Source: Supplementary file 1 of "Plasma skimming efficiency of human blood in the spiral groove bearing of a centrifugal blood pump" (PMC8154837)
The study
The authors circulate donated human blood at 37 °C through a transparent, hydrodynamically levitated centrifugal pump (4000 rpm, 5 L/min) and film red blood cells in the narrow gap between the spinning impeller and the bottom spiral groove bearing. Plasma skimming means a lower hematocrit in a side or narrow region than in the main flow.

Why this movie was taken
It is one of six at different circuit hematocrits (10 to 35%, set by adding buffered saline); this one is 35%. It is a grey-scale, unlabelled, single-view image under a xenon lamp; no fluorescent marker is used. The view was set to include one groove and one ridge of the bearing, but the frames carry no labels, so which region is which is not certain from them. The camera ran at 15,000 frames/s with a 1/900,000 s shutter; playback speed and scale are not given, and many frames in the file are repeats.

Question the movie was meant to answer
At this hematocrit, how much of the ridge area is occupied by red blood cells, and does this vary as the impeller turns?

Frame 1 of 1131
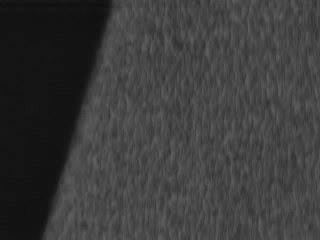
Human red blood cells, diluted with saline to a circuit hematocrit of 35%, are being sheared through the thin film between a spinning impeller and its spiral groove bearing. The grooves pump blood inward and build the pressure that levitates the impeller, while the ridges leave the narrowest gap. In narrow vessels and channels, deformable cells migrate away from walls, and side paths fed from the cell-poor layer receive diluted blood. The experiment asks whether the ridge gap is similarly skimmed, and whether its cell coverage varies as the impeller turns.

Here the cells crowd the brighter region, very probably the ridge: in the companion movie at 10% hematocrit, the same region holds sparse, separate cells over a pale impeller, as a skimmed narrow gap would. Their hemoglobin probably makes the darker flecks, with plasma between them. The dark region beyond the slanted boundary is probably the groove, where deeper blood absorbs more light, so its cells cannot be seen.

The fine grain runs in one direction, as expected if cells are aligned and stretched by shear. The impeller surface moves less than half a fleck length during the exposure, so motion blur adds to the elongation but cannot make all of it. A smoother, slightly brighter strip beside the boundary may hold fewer cells, but at 10% the cells stay evenly dense to about one cell length from this edge, so edge blur is likelier. Across the rest, cells look densely and fairly evenly spread, with no obvious cell-free zone; one frame cannot show whether coverage fluctuates.

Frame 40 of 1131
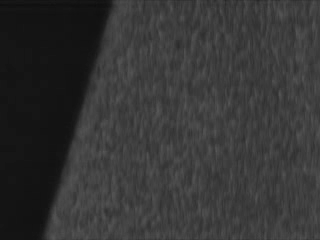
Red blood cells keep streaming through the probable ridge film, with fresh blood replacing what was there: the fleck pattern differs at each moment while its grain keeps the same direction, which fits steady shear orienting the cells. They still fill the film without an obvious plasma-only gap, so any skimming here is not a visible clearing of cells.

The film gradually darkens after a bright early stretch. More hemoglobin in the light path probably does this. In the companion 10% movie, at the same impeller angles, cells rise from about 1% to 13–15% of the film area while the bare impeller hardly dims. A wider gap or blood richer in cells could each bring more cells in; here their overlap hides any matching rise in covered area.

Several dark, blurred bodies much larger than the flecks appear early, each for a single moment. Similar bodies pass at nearly the same moments in the 10% movie, so they are probably marks on the impeller rather than cell clumps. A fainter spot stays in place while the cells change around it. It keeps its image position in the other movies although the bearing edge is shifted there, so it is most likely dirt on the optics and not a deposit on the bearing.

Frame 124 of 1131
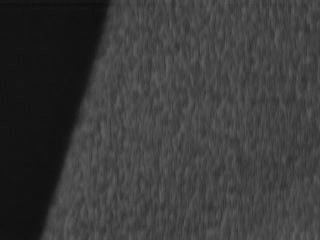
Red blood cells keep the film filled throughout, with a new fleck pattern at each moment and no visible plasma-only gap. What varies is the light returning from them. The film brightens and its grain sharpens partway through the interval, dims again, then partly recovers by the end. The darkening described earlier was therefore part of a fluctuation, not a lasting rise in hemoglobin.

Partway through, a broad, oblique dark band enters from the boundary and sweeps across the whole film within about 0.2 ms, with cell flecks visible inside it. The 10% movie shows the same band at the same impeller angle over almost cell-free film, so it is a feature of the impeller and not a passing mass of cells.

The slower brightness swing is different: in the 10% movie the cells thin out in the bright phases and return in the dim ones. A slightly thinner film, with fewer overlapping cells, would probably brighten the view and sharpen the grain. The interval covers less than a quarter of the 15 ms impeller turn, so it cannot yet show whether the swing repeats.

The smoother strip along the boundary is still there while the cells turn over, so it is not a passing patch of plasma; edge optics are the likelier cause.

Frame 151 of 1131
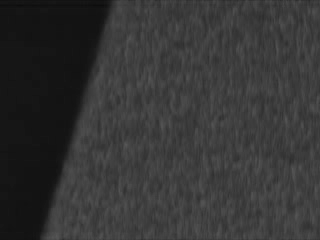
Red blood cells still fill the probable ridge film and are replaced between sampled moments, but the film enters another dim phase. Its brightness holds at first, then falls over the later part of the interval, and the flecks lose contrast and look less drawn out. No plasma-only gap opens, so the cell supply seems to continue while the optical signal changes.

A slightly wider gap as the impeller turns would probably do this: more overlapping cells absorb more light and blur one another's outlines. Weaker reflection from the impeller can explain little of it. At the same angles in the 10% movie the impeller hardly darkens, while cells rise from about 1–2% to 15% of the film area. The softer grain does not show that the cells have relaxed from their stretched shape, because overlap alone would soften it, and it cannot separate a thicker film from a higher local hematocrit.

The slanted boundary stays in place and about equally sharp, which fits an edge on the stationary bearing and makes a large camera focus shift less likely. The change more likely arises in the film itself.

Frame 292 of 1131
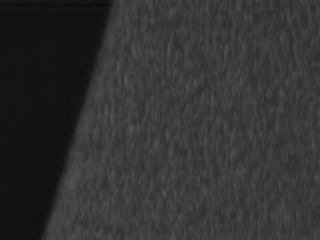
Red blood cells keep the probable ridge film filled, and fresh cells replace those seen before without any visible plasma-only gap. The film recovers partway, sinks to its dimmest so far, recovers a little, and ends dim. At the angles of that dimmest stretch the 10% movie holds its densest cells, nearly a fifth of the film area. Most likely, then, the gap passes more red blood cells here, by widening or by taking in richer blood, even though overlap hides it at 35%.

Partway through, a dark patch slanted across the cell grain appears for one moment with a paler patch beside it. Flecks remain visible inside it, so cells still occupy that area. The same dark-and-pale pair appears at the same angle in the 10% movie, so it belongs to the impeller; its paler part is not skimmed plasma.

Many compact dark bodies larger than the flecks pass, each for a single moment, including a pair close to the boundary. The pair has a counterpart in the 10% movie, which makes impeller marks likelier than cell clumps or bubbles. The faint fixed spot shows through in several moments, unaffected by the flow, as dirt on the optics would be.

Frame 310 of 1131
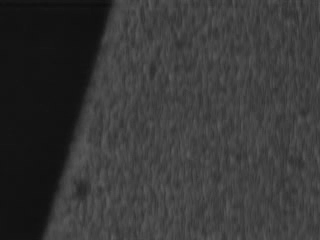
Red blood cells keep filling the probable ridge film, and the film comes out of its dim phase. It brightens gradually over the interval, and by the end the flecks look finer and more drawn out along the same direction. The pairing of brightness with sharper grain seen earlier has returned, which fits a slightly thinner film with fewer overlapping cells. The 10% movie agrees: at these angles its cells fall from about 13% to 5% of the film area while the impeller itself changes little. Here no plasma-only gap opens, so thinning of the cell layer is not the same as visible skimming.

Dark bodies larger than single flecks appear beside the boundary, one briefly near its upper part and a larger, blurred one lower down at the end. They lie on different tracks across the cell grain, so one mark cannot explain both; several marks at different radii on the impeller probably do, as for the bodies before them. The later body's soft outline suggests that it lies outside the focal plane. The faint fixed spot still shows through.

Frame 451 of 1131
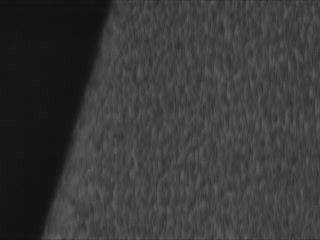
Red blood cells continue to fill the probable ridge film, and no plasma-only gap opens through two bright and two dim phases. The film brightens with crisp, drawn-out flecks, dims and softens, brightens again, then dims for longer before partly recovering.

From about frame 377 the film repeats the course it followed at the start of the movie, swing for swing. One turn at 4000 rpm lasts 15 ms, or 225 camera frames, so 376 file frames per cycle means that the file stores about five frames for every three recorded. The swings are thus locked to the impeller's angle, about six to a turn, rather than being chance changes in the blood. A tilt or wobble that opens and closes the gap would probably do this. The 10% movie shows the consequence for the cells: it is almost empty in the bright phases here and fills in the dim ones.

By the end the film is of middling brightness, with distinct, elongated flecks. The blurred body beside the boundary has gone, and a rounded one appears briefly farther into the film late in the interval. Bodies that passed early in the first turn also come back at the same distance from the axis one turn later, so they are impeller marks. The fixed spot remains where it was.

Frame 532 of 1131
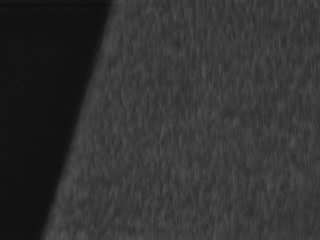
Red blood cells still cover the probable ridge film and turn over between moments, with no visible plasma-only gap. The broad, oblique dark band crosses again early in the interval, 376 file frames (one 15 ms turn) after its first crossing, with the same slant and with drawn-out cell flecks again visible inside it. It therefore rides on the impeller and is not a region of hemoglobin-rich blood. Dark bodies near the boundary and farther into the film follow it, as they did one turn before, so they are impeller marks too.

The film then brightens with crisp flecks and ends dim and soft, repeating the same part of the first turn. The repeat shows that the dimming follows the impeller's angle. A thicker film with more overlapping cells probably causes it: in the 10% movie the cells go from about 1% of the film area in this bright phase to 15% at the end, while the impeller's own reflection barely falls. The cell number in the gap therefore probably rises here too, although at 35% the flecks already cover the film and the covered area cannot show it.

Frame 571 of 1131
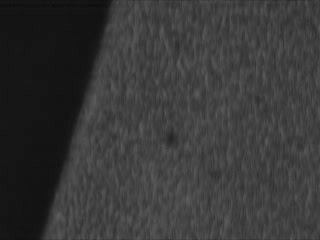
Red blood cells keep the probable ridge film filled as it comes out of its dim phase. The film brightens modestly and in small steps while fresh cells replace those before them, and the flecks become finer and more drawn out by the later part of the interval. No plasma-only gap opens, so this fits a slightly thinner film with fewer overlapping cells rather than a clearing of cells. At matching angles in the 10% movie, cells fall from about 15% to 5% of the film area. The cells' unchanged direction suggests that the shear direction holds through these swings.

At the end, a compact dark body larger than the flecks appears well inside the film. A body passed at the same distance from the axis exactly one turn earlier, so it is an impeller mark coming round again, not a cell clump or a bubble. Its return gives a marker of impeller angle, and the film is in the same stage of brightening at both passages. The fixed spot remains faintly visible, distinct from this body.

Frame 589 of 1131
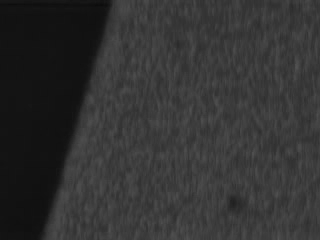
Red blood cells keep the probable ridge film filled while it passes from a middling phase into another dim one. Brightness holds at first, with crisp, drawn-out flecks, then falls in small steps over the later half as the flecks lose contrast. Fresh cells replace the old ones throughout and no plasma-only gap opens. The dimming probably reflects a slightly wider gap with more overlapping cells: at these angles in the 10% movie, cells climb from about 2–5% to 17% of the film area, with little change in the impeller's own reflection.

The dark body seen at the start is gone by the next moment, as expected of a mark moving with the impeller, which crosses the view in about one camera frame. Two more pass at different distances from the boundary, and each has a counterpart at the same distance one turn earlier, so these too are impeller marks. A third, soft-edged one at the end is probably another. They appear in both brighter and dimmer film because they mark angle, not cell number.

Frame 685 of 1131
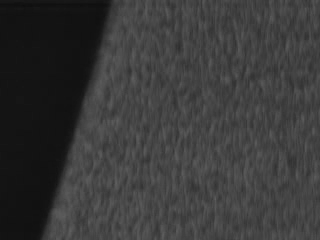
Red blood cells keep filling the probable ridge film while it passes its dimmest point, recovers, slips back partway, then brightens again to end with crisp, drawn-out flecks. Fresh cells replace earlier ones at each moment, and no plasma-only gap opens in either dim or bright film. The same sequence, including the reversal midway, occurred one turn before, so it follows the impeller's angle and is not a steady gain or loss of cells. A gap that narrows and widens is the likelier cause. In the 10% movie the dimmest point again holds the most cells, about 18% of the film area.

Compact dark bodies pass throughout the dim phase, each for one moment, including a pair near the boundary. The pair and several others have counterparts one turn earlier at the same distances, so they are impeller marks. A slanted dark patch with a paler patch beside it also returns one turn after its first appearance; it shows the impeller and not a local loss of cells.

The fixed spot still shows faintly at several moments. A second faint spot, farther from the boundary, also recurs in place. Like the first, it keeps its image position in the other movies, so it too is probably dirt on the optics and not a cluster of cells.

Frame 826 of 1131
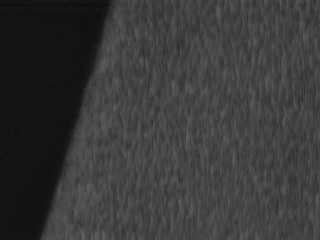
Red blood cells keep the probable ridge film filled through another two bright and two dim phases. The film brightens, dims, brightens again, dims once more and recovers partway by the end. The order repeats the turn before it, with a new turn beginning near frame 753. Fresh cells replace earlier ones at each moment and no plasma-only gap opens, so these swings give no sign of a visible clearing or of a lasting change in cell coverage. The 10% movie is nearly free of cells in both bright phases and refills in the dim ones. A gap that varies with impeller angle, thinnest when the film is bright, is therefore the likelier cause.

The cells' grain keeps its direction throughout, and at the end drawn-out flecks are distinct at middling brightness.

Compact dark bodies pass beside the boundary in the first dim phase and at the far side in the second bright one. Those with counterparts at the same distances one turn earlier are impeller marks. They occur in dim and bright film alike, so they do not cause the swings. The second faint spot, farther from the boundary, shows at the same place while the cells around it change, as dirt on the optics would.

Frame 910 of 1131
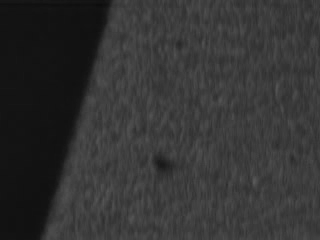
Red blood cells keep the probable ridge film filled and are replaced at each moment, with no visible plasma-only gap. The broad, oblique dark band crosses early for the third time, again 376 file frames (one turn) after its previous crossing, with drawn-out flecks inside it. It lies roughly parallel to the boundary and moves away from it across the film, as a slanted feature carried by the impeller would. It is not a transient region with more hemoglobin in the light path.

Two dark bodies follow together, one beside the boundary and one well inside the film. Both passed at the same distances one turn earlier, so the order of band then bodies is simply the layout of marks around the impeller. The film next brightens and its flecks sharpen, so neither band nor bodies cause the dimming.

Another mark passes briefly at the far side. The film then dims and the flecks soften, with a larger, blurred body appearing at the end. In the 10% movie cells climb from about 1% to 15% of the film area during this dimming, so more cells in the light path are probably responsible here too. The original fixed spot holds its place throughout, unlike these bodies.

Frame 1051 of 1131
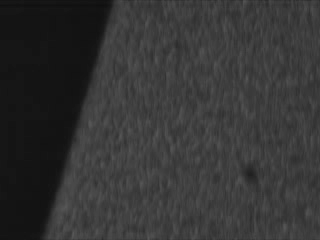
Red blood cells keep the probable ridge film filled through another full swing. The film brightens and the drawn-out flecks sharpen, then it dims strongly and the flecks soften; it brightens again and slips back to fairly dim by the end, with flecks still distinct. Fresh cells replace the earlier ones each time and no plasma-only gap opens, so there is still no visible skimming or lasting loss of cell coverage. This stretch of the turn has now run the same way three times, with the deepest dimming at the same angle. At that angle the 10% movie holds its densest cells, so a gap that opens there and passes more cells remains the likelier cause.

The blurred body clears early. After the dim phase, compact dark bodies appear one after another at different distances from the boundary. Their near-to-far order, seen before, is that of marks arranged on the impeller: bodies at the same distances passed a whole number of turns earlier. They are therefore not chance cell clumps or bubbles. The original fixed spot remains faintly visible at the end.

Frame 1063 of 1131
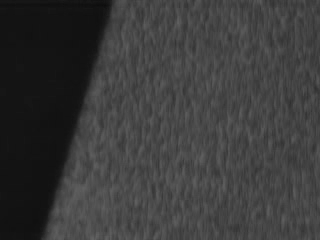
Red blood cells keep the probable ridge film filled as it brightens again, mostly in the later part of the interval after a slight early dip. The flecks end finer and more drawn out along the same direction, with fresh cells at each moment. Brightness and grain sharpness rise together here, as a slightly thinner film with fewer overlapping cells would probably produce. At the same angles in the 10% movie, cells fall from about 11% to 3% of the film area.

At the end, the smoother bright strip looks broader along the lower boundary, with weaker flecks. A similar bright patch appears near the boundary at the same stage of the turn in the 10% movie, where sparse cells leave the impeller in view. The patch is therefore probably a brighter part of the impeller and not a local loss of cells. Fine texture remains inside it, so it is not a clear plasma-only gap.

The dark body seen at the start is gone by the next moment, and a fainter one appears briefly midway, somewhat nearer the boundary. Such bodies need not come in near-to-far order, because they are marks scattered around the impeller. The original fixed spot stays in place.

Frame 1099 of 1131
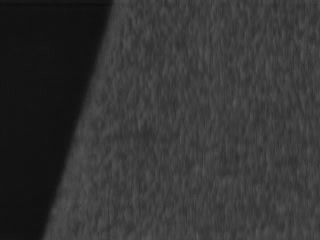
Red blood cells keep the probable ridge film filled as it passes from the brightest phase of the turn into another dim one. The film stays bright through the first half, with crisp, drawn-out flecks, then darkens progressively to the end as the flecks soften. Fresh cells appear at each moment and no plasma-only gap opens. The same fall occurred at this angle in both earlier turns. In the 10% movie, the film is almost empty of cells in the bright half and then fills from the boundary, as cells come off the groove onto the ridge, reaching about 15% of its area. Here too the dimming probably means more cells in the gap, but at 35% near and far parts of the film darken almost together, as a widening gap would make them.

The broadened bright strip along the lower boundary disappears by the next moment, when ordinary flecks fill that area. It was therefore transient, and not evidence of a standing cell-poor layer.

As dimming begins, a small dark body with pale margins appears briefly within the film, probably another impeller mark. At the end, a diffuse dark smear lies across the cell grain near the boundary. Shear should draw a clump out along the grain, so an out-of-focus impeller mark is somewhat likelier. The original fixed spot stays in place.

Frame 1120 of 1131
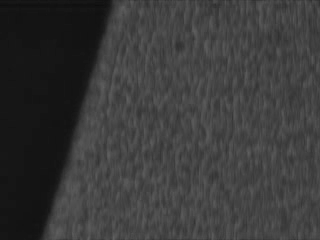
Red blood cells keep the probable ridge film filled as it recovers slowly from its dim phase. The film stays dim, with only small changes, through most of the interval, then brightens modestly at the end, when the flecks become crisper and more drawn out. Fresh cells replace the earlier ones throughout and their grain keeps its direction, so shear and cell supply seem unbroken. No plasma-only gap opens, though overlapping cells could hide a change in local hematocrit. In the 10% movie, cells thin to about 5% of the film area and return to 10% or more over the same angles, a change that the covered area at 35% does not reveal.

The diffuse smear is gone by the next moment, so it was not stuck to the bearing. A compact dark body then appears once, close to the boundary, while the film is still dim. A body passed at the same distance one turn earlier, so this is an impeller mark. The original fixed spot persists as cells turn over around it, and is clearest at the end. A fainter spot is also visible farther into the film; both are probably dirt on the optics.

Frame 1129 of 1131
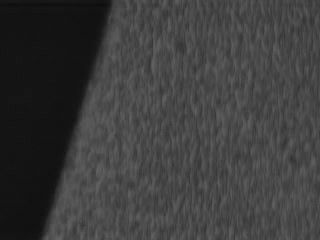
Red blood cells keep the probable ridge film filled to the end of the movie. The recovery from the dim phase now quickens: the film climbs almost to the brightest level of the turn, and the drawn-out flecks look finer by the last moment, with their direction unchanged. A thinner film is the likely cause, since at these angles the 10% movie loses nearly all its cells, from about 11% to 1% of the film area. Fresh cells replace the earlier ones at each moment, with no plasma-only gap, oblique band or distinct large dark body. The original fixed spot fades and strengthens but holds its place as cells turn over, as dirt on the optics would.

Across the movie, which spans three impeller turns, cells appear to cover most of the ridge at 35% hematocrit, while brightness repeats the same swings each turn without an obvious loss of coverage. The number of cells in the light path therefore probably varies with impeller angle, although the covered area stays near complete. Because overlapping cells can hide moderate dilution, this does not rule out plasma skimming or provide an occupied-area fraction.

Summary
Human red blood cells at a circuit hematocrit of 35% are sheared through the thin film between a spinning impeller and its spiral groove bearing. The grooves pump blood to levitate the impeller, and the ridges leave the narrowest gap. In other narrow channels, deformable cells drift from walls, so side gaps can receive diluted blood. Here cells crowd the probable ridge at every moment, with drawn-out flecks sharing one direction from frame 1 to frame 1129.

Film brightness rises and falls by about a quarter and repeats almost exactly every 376 frames. That is one 15 ms turn at 4000 rpm (225 camera frames), so the movie spans three turns, with about six swings in each. It is bright near frames 1, 325, 390, 705, 765 and 1080, and dimmest near 230, 604 and 980. A gap that opens and closes with impeller angle probably causes this. A broad, oblique dark band crosses once per turn, at 89–93, 465–467 and 841–843, and nearly all the large dark bodies return at the same radius a whole number of turns later, so both belong to the impeller. No clear plasma-only gap opens.

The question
The movie answers this partly. Red blood cells appear to cover most of the probable ridge at every angle, with no large clear area in frames 1, 292, 589, 1051 or 1129. A later paper describes occupancy in this experiment as close to 1 at 35% (PMC11345322). I cannot give my own percentage, because cells overlap, outlines blur and no calibrated threshold separates cells from plasma.

Variation with turning can be tested. The light from the film follows the impeller's angle, three times over. The companion 10% movie shows what this probably means: at matching angles, cell coverage there swings between about 1% in the bright phases and 15–19% in the dim ones, while the bare impeller changes by only about 5%. At 35% the number of cells in the gap therefore probably also varies with angle, but overlap keeps the covered area near complete and hides it. Near-complete apparent coverage does not rule out moderate plasma skimming.

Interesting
1. The cell flecks keep one direction while brightness swings, and are about three times longer than wide. During the exposure the impeller surface moves less than half a fleck length, so motion blur cannot explain all of the elongation. Cells are probably stretched and aligned by shear throughout. I am fairly sure about the shared direction, and moderately about stretching, since tilted cells could also look narrow. Chemically stiffened cells would test this.

2. In the 10% movie, cells enter from the groove side and spread across the ridge as each dim phase begins. At 35% the near and far parts of the film dim almost together. A gap that widens as the impeller wobbles may admit cells at low hematocrit and simply thicken an already full layer at high hematocrit. I have moderate confidence. Recording the gap with displacement sensors alongside the video would test it.

3. The faint fixed spots near the upper boundary and farther into the film are probably not biological. They keep their image positions in the 20% and 10% movies, although in the latter the bearing edge and its scratches are displaced. Dirt on the optics is therefore much likelier than a platelet or protein deposit. I am fairly confident. Refocusing or moving the camera would settle it.

